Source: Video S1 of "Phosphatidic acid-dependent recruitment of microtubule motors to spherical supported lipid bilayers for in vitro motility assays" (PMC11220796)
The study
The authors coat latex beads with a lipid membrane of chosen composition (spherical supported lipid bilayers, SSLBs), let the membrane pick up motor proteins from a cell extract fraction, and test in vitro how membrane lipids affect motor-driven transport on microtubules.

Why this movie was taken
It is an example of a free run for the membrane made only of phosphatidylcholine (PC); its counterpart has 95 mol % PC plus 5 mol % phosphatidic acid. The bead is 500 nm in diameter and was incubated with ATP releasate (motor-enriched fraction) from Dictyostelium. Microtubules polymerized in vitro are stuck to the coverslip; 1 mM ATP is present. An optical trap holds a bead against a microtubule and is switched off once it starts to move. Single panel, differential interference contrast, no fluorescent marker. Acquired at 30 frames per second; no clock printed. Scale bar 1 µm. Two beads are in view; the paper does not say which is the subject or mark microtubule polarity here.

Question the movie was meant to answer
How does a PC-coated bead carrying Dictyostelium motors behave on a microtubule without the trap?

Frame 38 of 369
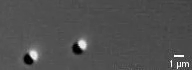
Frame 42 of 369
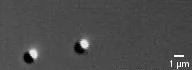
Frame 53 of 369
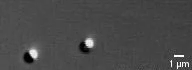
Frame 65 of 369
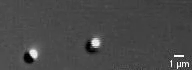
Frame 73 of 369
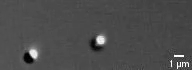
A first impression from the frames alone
The bead's image changes with its transport mode: stops are almost absent before it changes height or orientation, frequent afterwards. Seen: while held (frames 1-38) the bead's two lobes are evenly split. From about frame 42 to 85 the bright lobe is round and wrapped by a dark crescent, even in frames with little interlacing (74, 85). By frame 94, after the 0.9 µm sideways shift, the even split is back and mostly stays. The glass-bound neighbour does not change in this way, so this is not a global refocus. In the crescent phase the bead covers about 3 µm with stalls of only about 0.2 s or less. All the long stops and slow creeping come after the even split returns. Inference: after release the bead may ride higher on top of the microtubule, then roll down beside it toward the glass, where surface contact, or more motors within reach, makes it pause. Bead height or flank would then be a hidden variable in run speed and pausing, separate from membrane lipid. Caution: the crescent is partly linked to motion, and evenly split frames also occur while the bead runs.

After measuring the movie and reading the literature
Bead image shifts, but doesn't predict stops
In one bead, the image really changes shape for about one and a half seconds after the laser trap lets go, perhaps because the bead moves up or down, but three of its four fast runs happen without that shape and the bead in the matching film stops without losing it, so the shape is not shown to control stopping.

The tests this claim most needs, a focus calibration and more PC beads, cannot be run here; and the counts available mostly go against height as the cause of pausing.

The image change itself is real, in one bead. While trapped it is evenly split; from about frame 42 it becomes a bright disc wrapped by a dark crescent, and by about frame 95 it is near the split again. Bright-lobe anisotropy goes 1.41, 1.11, 1.33, while the glass-bound neighbour stays at 1.43-1.44. The neighbour did respond to the early stage or focus adjustment, so its constancy is informative. Clean frames without combing show the same difference, and the largest one-frame jump, at 85-86, is 0.38 against a neighbour maximum of 0.04. The change therefore belongs mostly to the bead. Against a purely local cause, background brightness follows the crescent (r about -0.87), unexplained.

A change of height is the simplest inference, not an observation. The lateral shift of 0.8 µm at frames 70-95 is somewhat more than rolling around one straight microtubule should give, so a curved, loose or crossing microtubule is plausible. The PA film does not settle it: its bead also turns from split to crescent, but gradually, beginning while it is still held and as the background falls, which suggests a focus or trap adjustment.

Does the image predict stopping? In favour, 3 of 3 post-release PC stops began with a split image, and the crescent phase has no slow stretch above 0.17 s. Against, 3 of 4 fast PC runs were split or nearly so, at 1.7-1.8 µm/s where measured, versus 1.86; a partial crescent returned during 1 of the 3 stops; and in the PA film 3 of 3 post-release stops kept the crescent, the last for three seconds. After frame 94 anisotropy does not relate to speed (rho -0.02), though the template score does weakly (r +0.24). The PA bead differs in lipid, probably motor, and perhaps focus, so this shows that losing the crescent is not needed for a stop, without excluding an effect in PC beads. The early correlation is essentially one episode.

The paper reports this film's frequent pausing and the PA film's smoother run and plots tracks. In the passages read and Figs 1-5, S1 and S2 nothing addresses bead height or image. Calibrated off-axis cargo motion with pauses and z changes at crossings is published (PMC5482975). What is left is one uncalibrated in vitro example: useful mainly as a reminder that free-run tracks in two dimensions may hide repositioning.

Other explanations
1. Global refocus or illumination change. For: background falls 80 to 69, recovers to 76 and follows the score; mmc3 changes while held, with background. Against: neighbour nearly unchanged in frames 45-369; 85-86 step absent in neighbour and background. About 15% as main cause; a small contribution is likely.
2. Interlacing/motion blur. Against: clean-frame comparison; crescent in a stationary mmc3 bead. About 3%.
3. Curved, loose or crossing microtubule: the bead changes path at 70-95, changes height because the track lies differently, and stops there. For: 0.8 µm lateral change exceeds about 0.64-0.67 µm from a flank-to-flank roll (bead radius 0.25 µm, motor 70 nm, Figs 1A, S2D), and the stop at 96-124 follows. Against: no microtubule visible. About 35%, included within repositioning, not exclusive.
4. First reader's version: rolling toward glass gives contact or more motors and hence pauses. For: late image resembles the glass-bound bead; 3 of 3 PC stops begin split. Against: the trapped bead was also split; 3 of 4 PC runs split; 3 of 3 mmc3 stops crescent. About 10%.
5. Tilt/rotation. Against: a plain sphere looks the same when turned; would need debris. About 5%.

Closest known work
Nearest: PMC5482975 (opened, passages): vesicles in cells shift off-axis (83 nm xy, 73 nm z on average in 15 subtrajectories) and pause and change z when switching microtubules at crossings (6 of 10 cases). Same: axial plus lateral repositioning, pauses at obstacles. Differs: cells, calibrated 3D. Left as new here: only one uncalibrated in vitro example on a lipid-coated bead.
PMC6783262 (opened, passages; of its cargo-rotation section only the heading and opening sentences): 500 nm kinesin or dynein beads, pausing at obstacles, cargos said to rotate around the microtubule. Differs: purified motors, added obstacles.
PMC11220796 (source, opened): same film, reports pausing only.
PMC7876049 (abstract only): 3D bead trajectories around a suspended microtubule.
PMC9926277 (abstract only): vertical force speeds KIF1A detachment; not pausing.

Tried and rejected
Repeated frames: none. Interlacing as cause: rejected (10). Global refocus as main cause: disfavoured by neighbour and step (13, 20, 31), not wholly excluded because the background correlation is unexplained. Automatic-gain lag: no clear lag (26). Lateral position as sole driver: offset +0.29 µm at frame 235 with score near 0.15 (20, 26). Circular-shift test (p about 0, r 0.63): favours a link but mainly reflects one episode, so not relied on. mmc3 as independent proof that trap release changes height: dropped, since its image changes while still held (31). Shape scoring of mmc4 and mmc5: a different optical image, anisotropy roughly 1.24-1.36, not comparable (31). Could not run: focus calibration, deinterlaced raw fields, suspended microtubules, more PC beads.

